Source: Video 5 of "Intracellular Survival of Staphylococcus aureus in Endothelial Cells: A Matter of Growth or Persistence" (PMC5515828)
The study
The authors infect human endothelial cells (EA.hy926 line) with Staphylococcus aureus USA300 and follow what happens to the internalized bacteria and their host cells. They compare wild type with ΔhemDBL, a heme-biosynthesis mutant that mimics the slow-growing small colony variant.

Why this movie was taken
To follow infected cells live. Cells were infected for 1 h at a multiplicity of infection of 1, washed, and kept in gentamicin, which kills extracellular bacteria but penetrates cells poorly. Green: GFP-expressing bacteria. Red: DNA of dying, permeable cells (propidium iodide for wild type, Cytotox Red for the mutant). Grey: transmitted light. Single panel; the printed clock runs from 00:00:00 to 63:45:00 (hours first). The paper states one image every 20 min. Scale bar 50 µm.

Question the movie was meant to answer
What happens over time to the intracellular bacteria and to the cells containing them?

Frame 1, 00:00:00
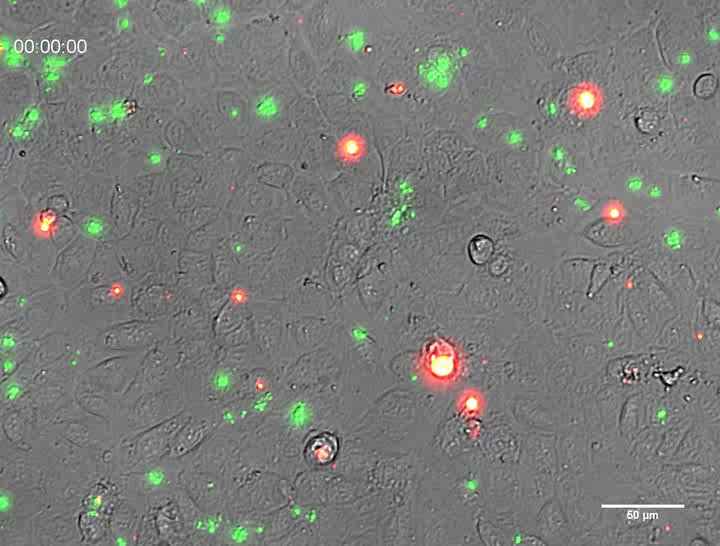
The system is a monolayer of human endothelial cells carrying *Staphylococcus aureus*. In other work, the bacterium's fibronectin-binding proteins bridge to host α5β1 integrin and the cell engulfs it (PMC10269700) into a phagosome that turns acidic; some bacteria survive there, others use secreted modulins to escape to the cytosol (PMC11203666), multiply and kill the host. Gentamicin removes released bacteria, so the film tests whether sheltered ones are cleared, persist or grow and kill. The cells shown are the same ones as in the study's wild-type movie, so these bacteria are very probably wild type; a heme-deficient *hemB* variant killed fewer epithelial cells despite a higher load elsewhere (PMC5113970).

At clock zero, the monolayer is largely alive: most cells are flat and spread, with visible nuclei, and exclude the death dye. GFP bacteria lie over many of these cells, from single specks to clumps several micrometres wide, with one cluster about 20 µm across. Since one coccus is about 1 µm, the clumps hold many bacteria, through uptake of aggregates or growth before filming; their position suggests they are internal but cannot prove it. A few cells or remnants are already permeable, their DNA strongly stained, and most show no obvious bacteria, so early death probably partly reflects handling or normal turnover.

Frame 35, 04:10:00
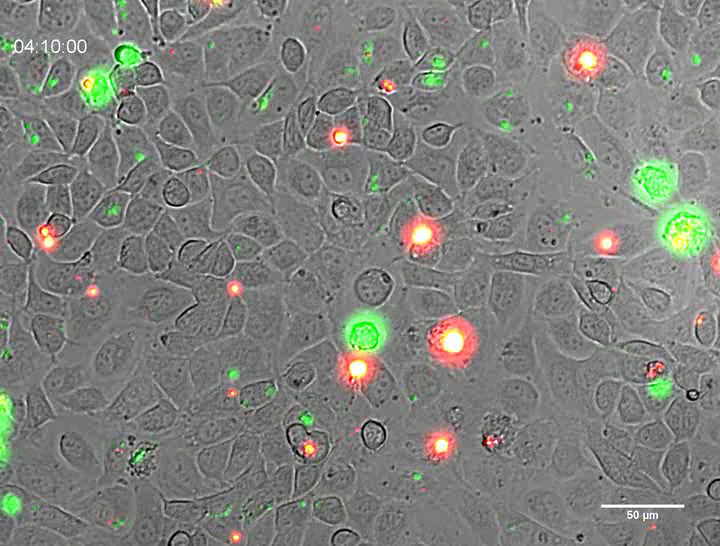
A minority of endothelial cells lose control of their bacteria, while most neighbours stay spread and dye-negative. In the central cell, the GFP focus swells from roughly 9 to over 20 µm across in four hours, which fits several rounds of division. The growth stays within one cell's outline despite gentamicin, supporting an intracellular location.

The host responds after the bacteria expand: this cell rounds up by about 3 h 20 min, yet still excludes dye. Near the right edge, one of two heavily loaded cells rounds and blebs by about 3 h, then shows dye in its core by 4 h 10 min. Toxins acting from within probably collapse adhesion and cytoskeleton before the membrane fails.

Many other foci stay small or fade; two followed closely lose about half or more of their GFP in four hours, perhaps through lysosomal killing or sharing between dividing hosts, though focus also shifted in the first hour. Two early dye-positive cells lack bacterial overgrowth. Such rapid growth and killing fit the wild-type strain.

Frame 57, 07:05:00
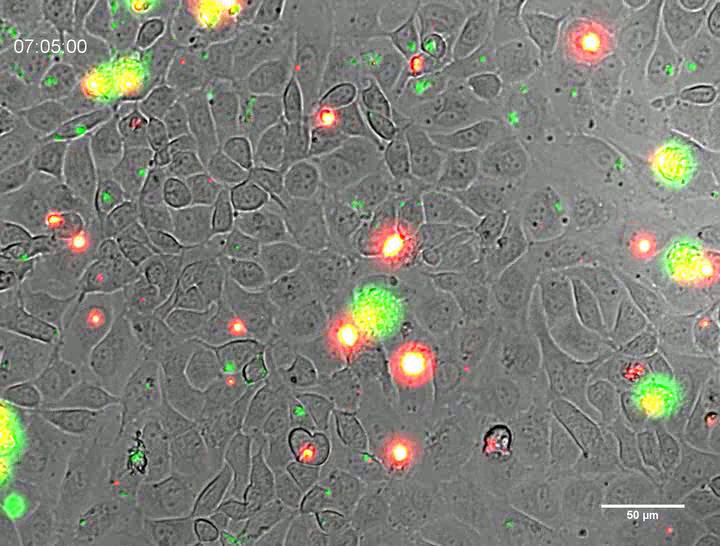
The most heavily infected endothelial cells now go from bacterial overgrowth through rounding to membrane failure. At upper left, a rounded host stains strongly by 4 h 35 min and the loaded cell against it by about 5 h 50 min. The upper cell of the right-edge pair becomes permeable between about 4 h 35 min and 5 h 25 min. Another cell at lower right fills with bacteria, rounds, then stains from about 6 h 15 min.

The central GFP mass enlarges until roughly 5 h 50 min and then stalls. Dye appears over it from about 4 h 35 min, but mainly on the side touching a dye-positive corpse, whose glow overlaps it, so the moment its own membrane fails is uncertain. A leaky membrane would admit gentamicin and end host nutrition, although lingering GFP cannot show whether the bacteria are alive. The corpses stay compact, with no visible spread to neighbours.

Most surrounding cells stay spread and dye-negative. One without visible bacteria forms a metaphase plate at 5 h 25 min and appears as two daughters by 5 h 50 min, so neighbours still divide. Killing therefore tracks bacterial load within individual cells, which argues against a lethal diffusible toxin.

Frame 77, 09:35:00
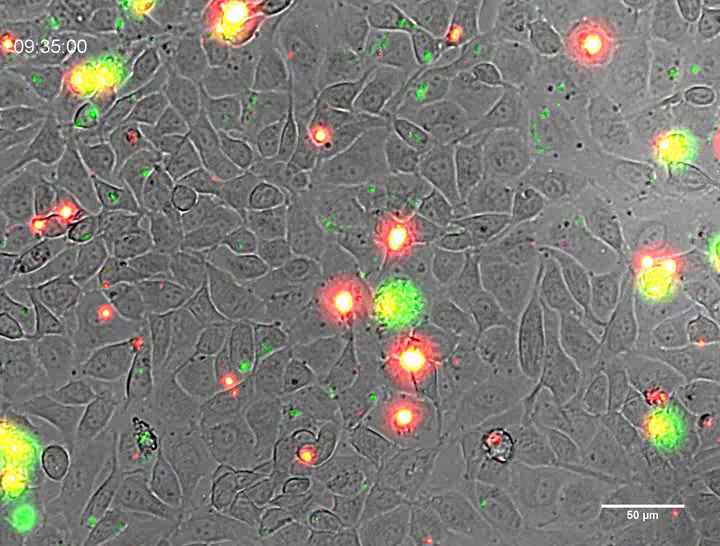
The infection now divides into stalled, heavily loaded corpses and living cells that hold small bacterial loads. The central GFP mass has contracted slightly, to about 32 µm, and no small focus bursts into rapid overgrowth, so the first wave of killing has largely slowed. At the lower-left corner, though, one dye-negative focus keeps growing, from about 10 µm at 1 h 40 min to about 16 µm now, far more slowly than the bacteria in the first hosts. The larger masses beside it, partly outside the field, become strongly dye-positive by 8 h 45 min. GFP persists in the corpses, so these bacteria have not simply lysed, but that does not show they are viable.

As the dye-positive corpse parts from the central mass, moderate dye remains over it where none existed before 4 h. Its host has probably lost its barrier by now, although neighbouring glow still contributes. The two heavily loaded cells near the right edge show wider dye overlap, consistent with advancing permeability.

Corpses shift about 20 µm in different directions, and those near the right edge converge. Moving, reshaping live neighbours probably push or drag them. No bacterial growth spreads into those neighbours, consistent with gentamicin restraining released bacteria.

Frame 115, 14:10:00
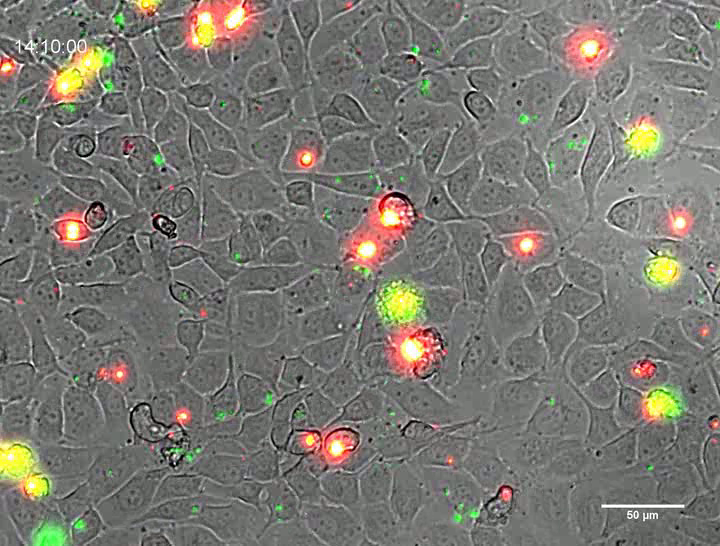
The bacteria-filled corpses are now deteriorating, while living endothelial cells appear to be reworking the dead material. Dye builds gradually across the central GFP mass, which stopped growing hours ago and shrinks slightly. The stain is spread through the mass rather than confined to one nucleus, so it may mark permeable bacteria as well as host DNA. Gentamicin entering the leaky corpse could cause this, although nearby glow could contribute.

Near the right edge, two bright dye-positive bodies leave the loaded mass, yet the mass stays dye-positive and becomes more compact. Part of its earlier overlap was therefore their signal, but not all of it. One of these bodies travels roughly 80 µm in about three and a half hours, probably carried by a moving living cell. Dark-rimmed, rounded outlines also form around several dye-positive bodies, which suggests engulfment, known in other epithelia and endothelia, but contact or late blebbing could look similar.

Most of the monolayer stays spread. The lower-left focus still expands, to about 21 µm by 13 h 45 min, without its host taking up dye, so a large load alone does not yet break that membrane.

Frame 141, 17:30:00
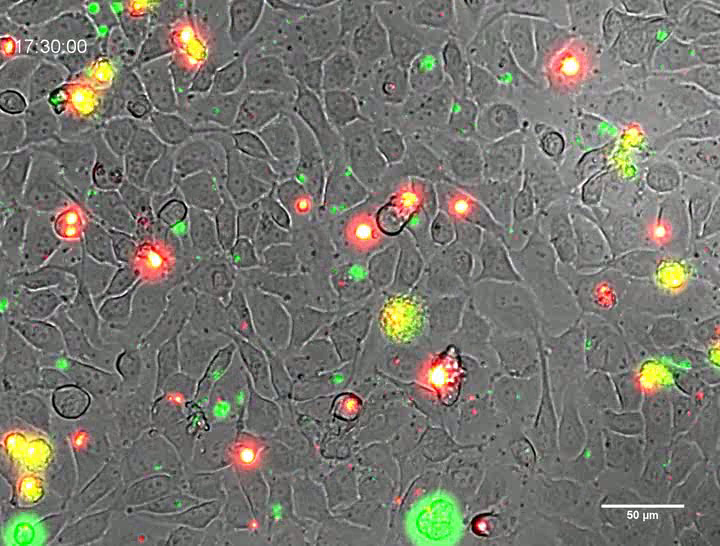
A second wave of bacterial overgrowth begins, so the earlier slowdown was not the end of intracellular growth. Near the bottom centre, a living cell holds only a few GFP specks at 14 h 10 min, but a bright focus about 17 µm wide by 15 h 25 min. It is rounded by 16 h 15 min and about 35 µm across at 17 h 30 min, still largely dye-negative. Such a fast expansion probably combines division with bacteria escaping a vacuole and spreading through the cytosol, although rounding and out-of-focus glow enlarge the signal. The lower-left host reaches the same state by a slower route: after expanding for over twelve hours its bacteria fill a cell that blebs at 15 h 25 min and is about 30 µm wide by 16 h 15 min, also excluding dye. Delayed onset could reflect a vacuole that held for hours, or later uptake of released survivors.

The older bacterial masses do not regrow: the central one stays near 30 µm, and the upper-right one breaks into irregular clumps after about 17 h, as its corpse apparently loses cohesion.

At mid-left, a shrunken body without obvious GFP becomes permeable at about 16 h 15 min, which resembles apoptosis ending in membrane failure.

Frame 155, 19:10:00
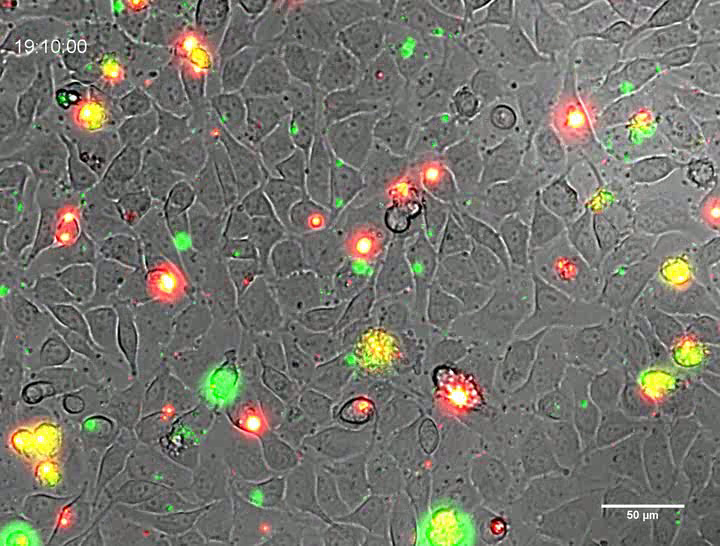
The second wave advances in two endothelial cells at different stages. Left of the bottom-centre cell, a spread cell loses control of its bacteria: its GFP focus grows from about 10 to 25 µm by 19 h 10 min, fastest after 17 h 55 min, and the cell draws in and rounds while still excluding dye. Division every 25 to 30 min in the cytosol could produce this, though nearby foci gathering together and out-of-focus glow probably add to it.

The bottom-centre cell, rounded at 16 h 15 min, gains dye across its GFP mass from about 18 h 20 min. Membrane failure thus follows rounding by roughly 2 h, similar to the first wave.

Older corpses keep breaking down. The central mass becomes granular and more strongly stained, and the upper-right mass separates into two shrinking clumps about 50 µm apart, probably pulled apart by moving neighbours. Those neighbours might engulf fragments, but none visibly develops overgrowth from them.

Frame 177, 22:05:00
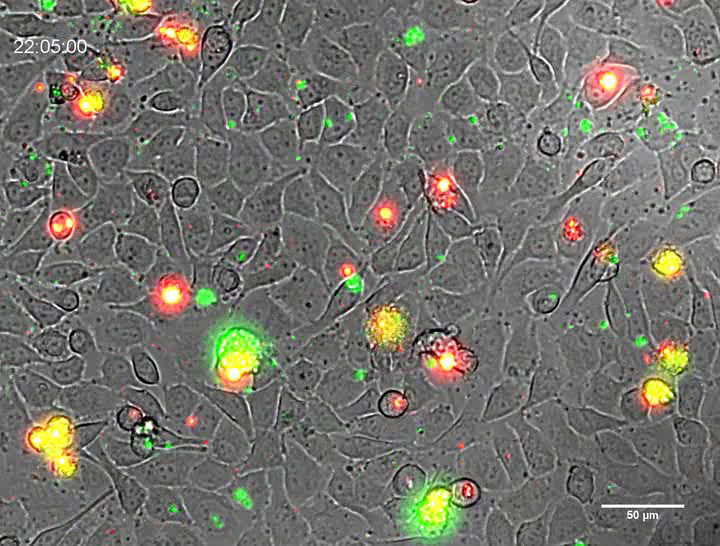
The second-wave cell left of centre passes from bacterial overgrowth into late collapse. Its GFP mass grows from about 25 to 35 µm, mostly by 20 h 25 min, then stalls; out-of-focus glow inflates the size. A dye-positive corpse meets it by 20 h 25 min and seems to share its outline, so the strong stain at that end cannot be taken as this cell's own membrane failure. The smooth rim visible at 21 h 15 min has become ragged by 22 h 05 min, which suggests the host envelope is breaking, while the far side remains mainly GFP.

In the bottom-centre cell, the GFP mass turns irregular and loses much of its halo, fitting gentamicin entry and lost host support after permeabilization.

At upper right, an old corpse fragment hands bacteria on. Dye-negative GFP clumps peel away from it by about 20 h 25 min and, from 21 h 15 min, sit as several discrete foci that move with one spread neighbour. Uptake by that cell would explain this, though clumps stuck to its surface could look alike. Elsewhere small foci persist without clear growth, so losing control remains a cell-by-cell event.

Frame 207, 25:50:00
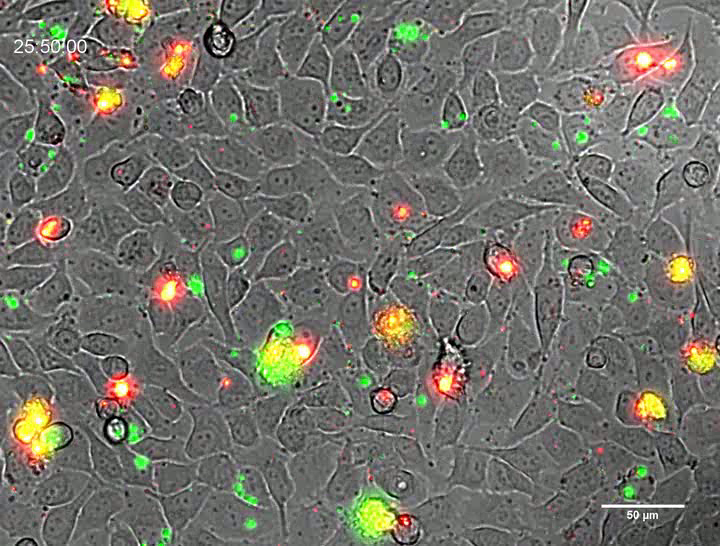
A living endothelial cell touching the bacteria-laden corpses at lower left now becomes the next candidate for loss of control. It rounds by about 22 h 30 min and still excludes dye at 25 h 50 min, with a GFP focus enlarging inside it. That is long for mitosis, and no daughters appear, so toxin-driven rounding is more likely. The cell already carried this focus from at least 19 h, before it touched the corpses, so its own bacteria explain the signal better than pick-up of survivors there, although neighbouring glow adds to it.

The left-of-centre GFP mass stays near 35 µm as the dye-positive corpse swings around it. Dye remains strongest on the contact side, supporting the earlier caution. The small focus now at its margin probably belongs to a neighbour that moved in, rather than to regrowth.

To the right of the lower-left corpses, a weakly stained body brightens sharply between 24 h 35 min and 25 h without bacterial overgrowth, fitting late apoptotic membrane failure. At upper right, two dye-positive bodies come together within spread outlines, possibly engulfed by living neighbours.

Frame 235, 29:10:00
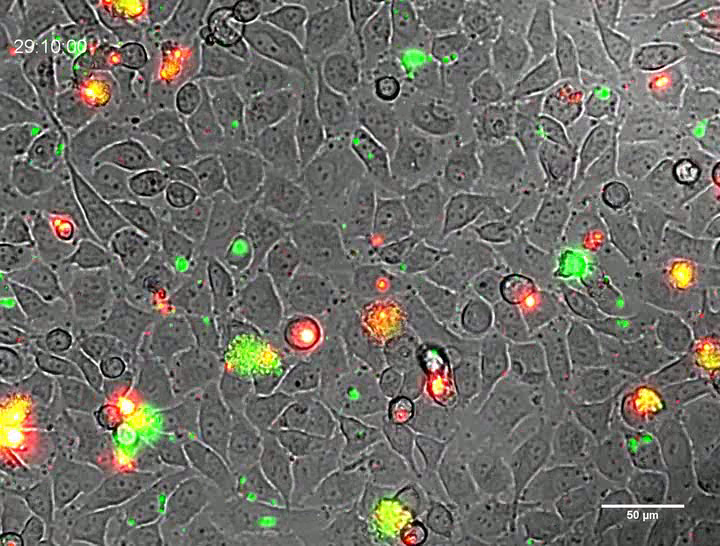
A third round of bacterial overgrowth begins while the older masses stay stalled. The rounded host against the lower-left corpses now fails: its smooth rim breaks into blebs by 27 h 05 min, a pale swollen body remains at 27 h 55 min, and dye floods it between 28 h 20 min and 28 h 45 min, about six hours after it rounded.

Just to its right, two small GFP foci beside a dye-positive body expand and crowd together from about 26 h 40 min, forming one irregular mass over 30 µm across by 29 h 10 min. Dye appears at its lower end by 27 h 30 min, so probably one of two adjoining hosts fails first. Bacterial transfer from dying neighbours is possible, but delayed escape from separate vacuoles would look similar. At right, scattered foci beside a rounded cell give way to a 20 µm dye-negative mass, through division, gathering or both.

The dye-positive corpse separates from the left-of-centre GFP mass by about 26 h 40 min, leaving only a patch of dye there. Much of the earlier contact-side stain was therefore the corpse's; that mass is granular and no longer growing.

At mid-left, a corpse without overgrowth fades into small fragments, fitting DNA degradation.

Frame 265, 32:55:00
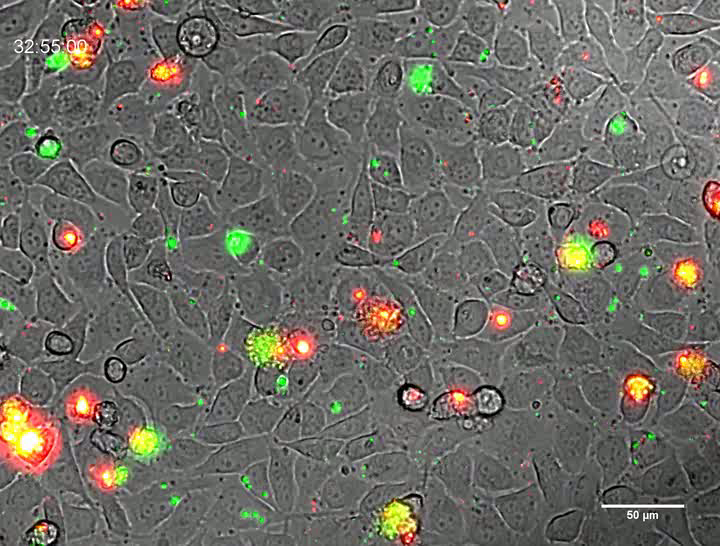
The third-wave hosts now lose membrane integrity, and their bacteria stop expanding. At right, the mass that excluded dye at 29 h 10 min takes up dye from about 30 h and is strongly stained by 32 h 55 min. The rounded cell already touching it stays unstained, and nothing shows bacteria passing into it. Near the lower-left corpses, the irregular mass separates from 30 h 25 min into a compact ball about 22 µm across and a smaller dye-positive body, so two adjoining hosts made up the earlier width.

Two living hosts go opposite ways. A cell left of centre rounds by 30 h 50 min as its GFP grows from about 11 to 17 µm. Its bacteria can be followed back as one 2–4 µm spot since clock zero, starting steady growth only at about 23 h and then doubling in GFP roughly every two hours. Prolonged containment that fails, rather than re-uptake, explains this host. Close by, a 12 µm focus that peaked between about 18 and 24 h has lost over half its GFP inside a spread, dye-negative cell, so that host is probably killing its bacteria.

At upper left, another cell rounds by about 31 h 40 min and then shows a concentrated GFP load.

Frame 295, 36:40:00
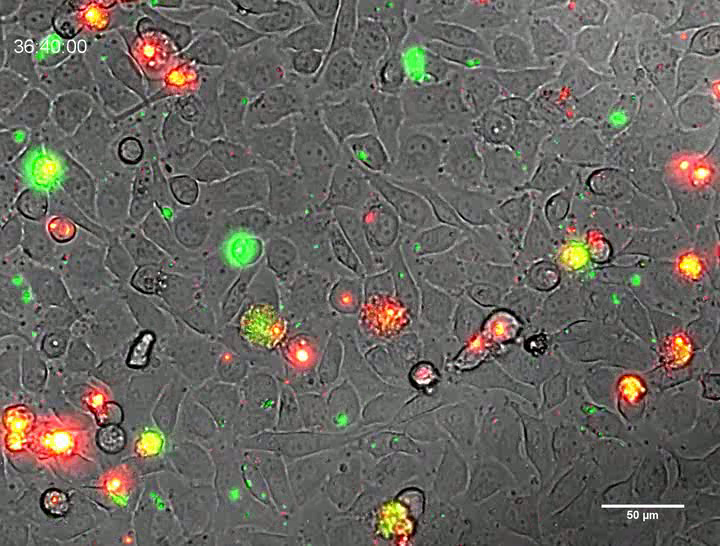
The two latest overgrown endothelial cells advance at different rates. The upper-left cell, already rounded, shows its GFP mass expanding from about 14 to 27 µm, mostly between 33 h 20 min and 35 h 25 min. Dye reaches its core by 36 h 40 min, roughly five hours after rounding, slower than in earlier hosts. Division probably combines with bacteria spreading through a failing cell, although glow enlarges the mass. The left-of-centre cell reaches about 23 µm and still excludes dye.

Other cells die without visible overgrowth. Swollen, rounded cells at far right and upper left abruptly become permeable by 34 h 10 min and 36 h 40 min, suggesting late membrane failure after apoptosis or swelling necrosis. Right of centre, another cell blebs by 33 h 20 min and condenses within an hour while excluding dye, resembling apoptosis. Nearby, a dye-positive corpse joins a rounded cell by 35 h 25 min, so dye there need not mark that cell's death; engulfment or simple overlap is possible.

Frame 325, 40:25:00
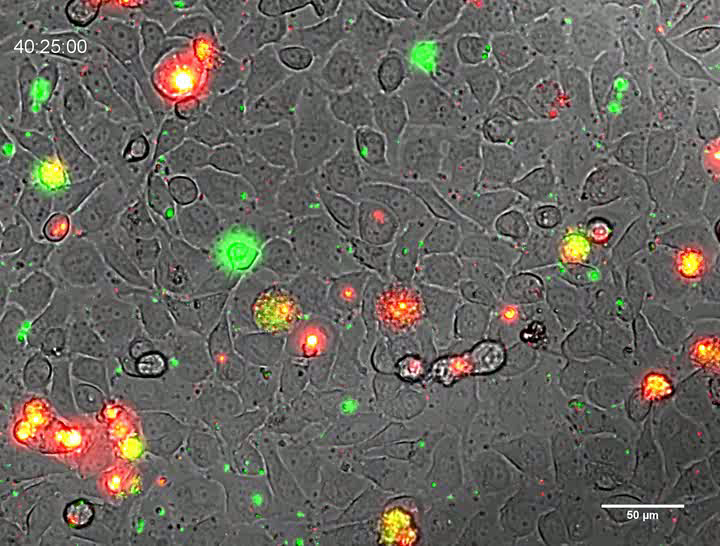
Endothelial cells keep dying by separate routes. Beside the lower-left corpses, a rounded cell without visible bacterial overgrowth excludes dye until 37 h 55 min, then stains brightly by 38 h 20 min. Such abrupt failure fits late apoptosis or swelling necrosis; toxins, corpse contact or a small hidden bacterial load could each be the trigger.

The left-of-centre host behaves differently. Its GFP mass enlarges from about 23 to 29 µm yet still excludes dye, over nine hours after rounding, so its bacteria probably multiply slowly or release less toxin than in earlier hosts; glow inflates the size. In the upper-left host, dye spreads across the mass while the GFP halo contracts, matching the earlier stall after permeabilization.

Right of centre, the dye-positive corpse parts from the rounded cell by 37 h 55 min, leaving that cell largely dye-negative. This confirms that the stain was the corpse's, and favours overlap over stable engulfment. Most small foci remain unexpanded in spread cells.

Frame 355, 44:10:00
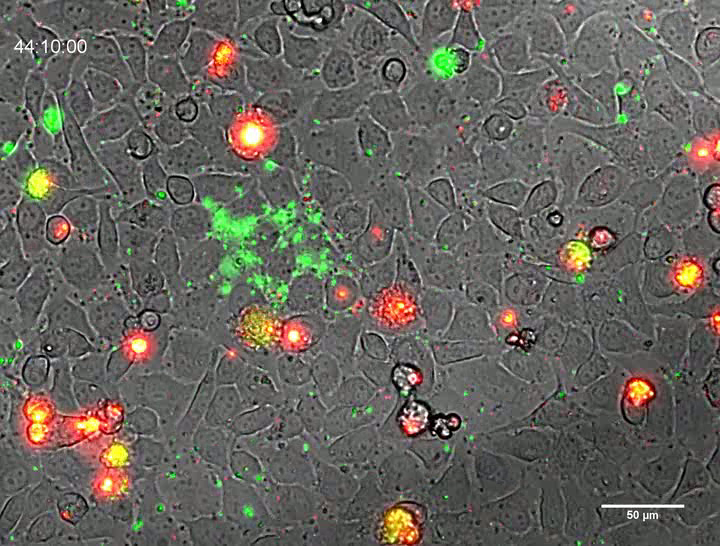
The left-of-centre host finally ruptures and sheds its bacteria, the first abrupt, wide dispersal seen here. Its GFP mass grows slowly to about 33 µm, is still intact at 43 h 45 min, and by 44 h 10 min lies in clumps across roughly 75 µm, over neighbours that stay spread. About 13 h after rounding, its envelope probably yielded to bacterial crowding plus toxin or protease damage. Earlier hosts leaked and stalled as compact corpses, perhaps because gentamicin entered before they were so full. The freed GFP shows almost no dye, and no stained host nucleus stands out yet, so the bacteria were probably still largely intact at release. They now face gentamicin unless neighbours engulf them, and no new infection is visible yet.

Cells without overgrowth die too. Right of centre, the rounded cell that stayed unstained beside a dye-positive corpse breaks into tight blebs between 41 h 40 min and 42 h 30 min, resembling apoptosis. At lower left, one of two adjoining rounded cells becomes permeable after 43 h 20 min, again abruptly. The upper-left corpse becomes more compact by 41 h 40 min and drifts about 55 µm, probably carried by living neighbours.

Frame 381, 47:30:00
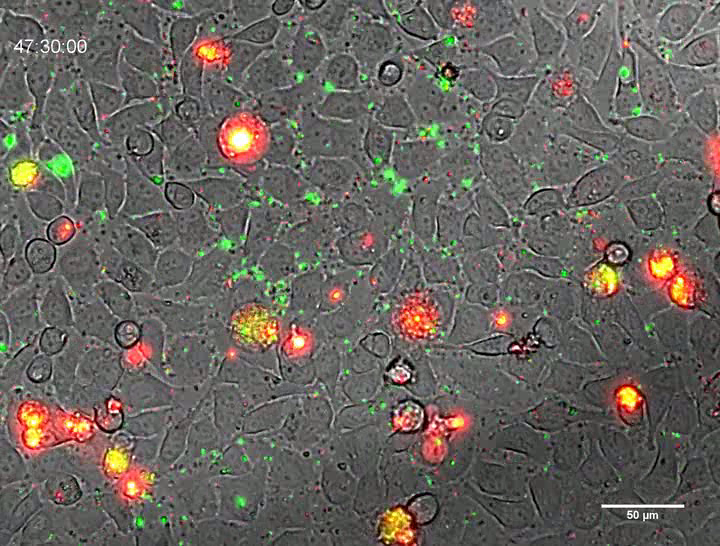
A second filled host now breaks up, while bacteria freed by the first scatter without visibly starting a new overgrowth. At upper centre, a dye-negative GFP mass about 20 µm wide breaks into clumps across roughly 40 µm by 44 h 35 min, leaving a dark, shrunken remnant with little GFP by 45 h 25 min. Rupture is therefore not unique to the left-of-centre host.

Where that first host stood, a small dye-positive body appears by 44 h 35 min, is brightest at 45 h and breaks up by about 46 h 15 min, probably the host's own nucleus staining after the bacteria had left. Its bacterial clumps line the margins of spread cells by 44 h 35 min, then thin and spread over more than 100 µm. Migrating neighbours probably sweep them along. Gentamicin killing, detachment or uptake could each reduce the GFP; sparse dye means killing cannot be confirmed, and delayed infection remains possible.

At mid-left, a spread cell carries a compact, dye-negative GFP mass of about 15 µm that does not grow. Below centre, a blebbed body without overgrowth takes up dye between 46 h 15 min and 47 h 05 min, resembling late apoptosis ending in membrane failure.

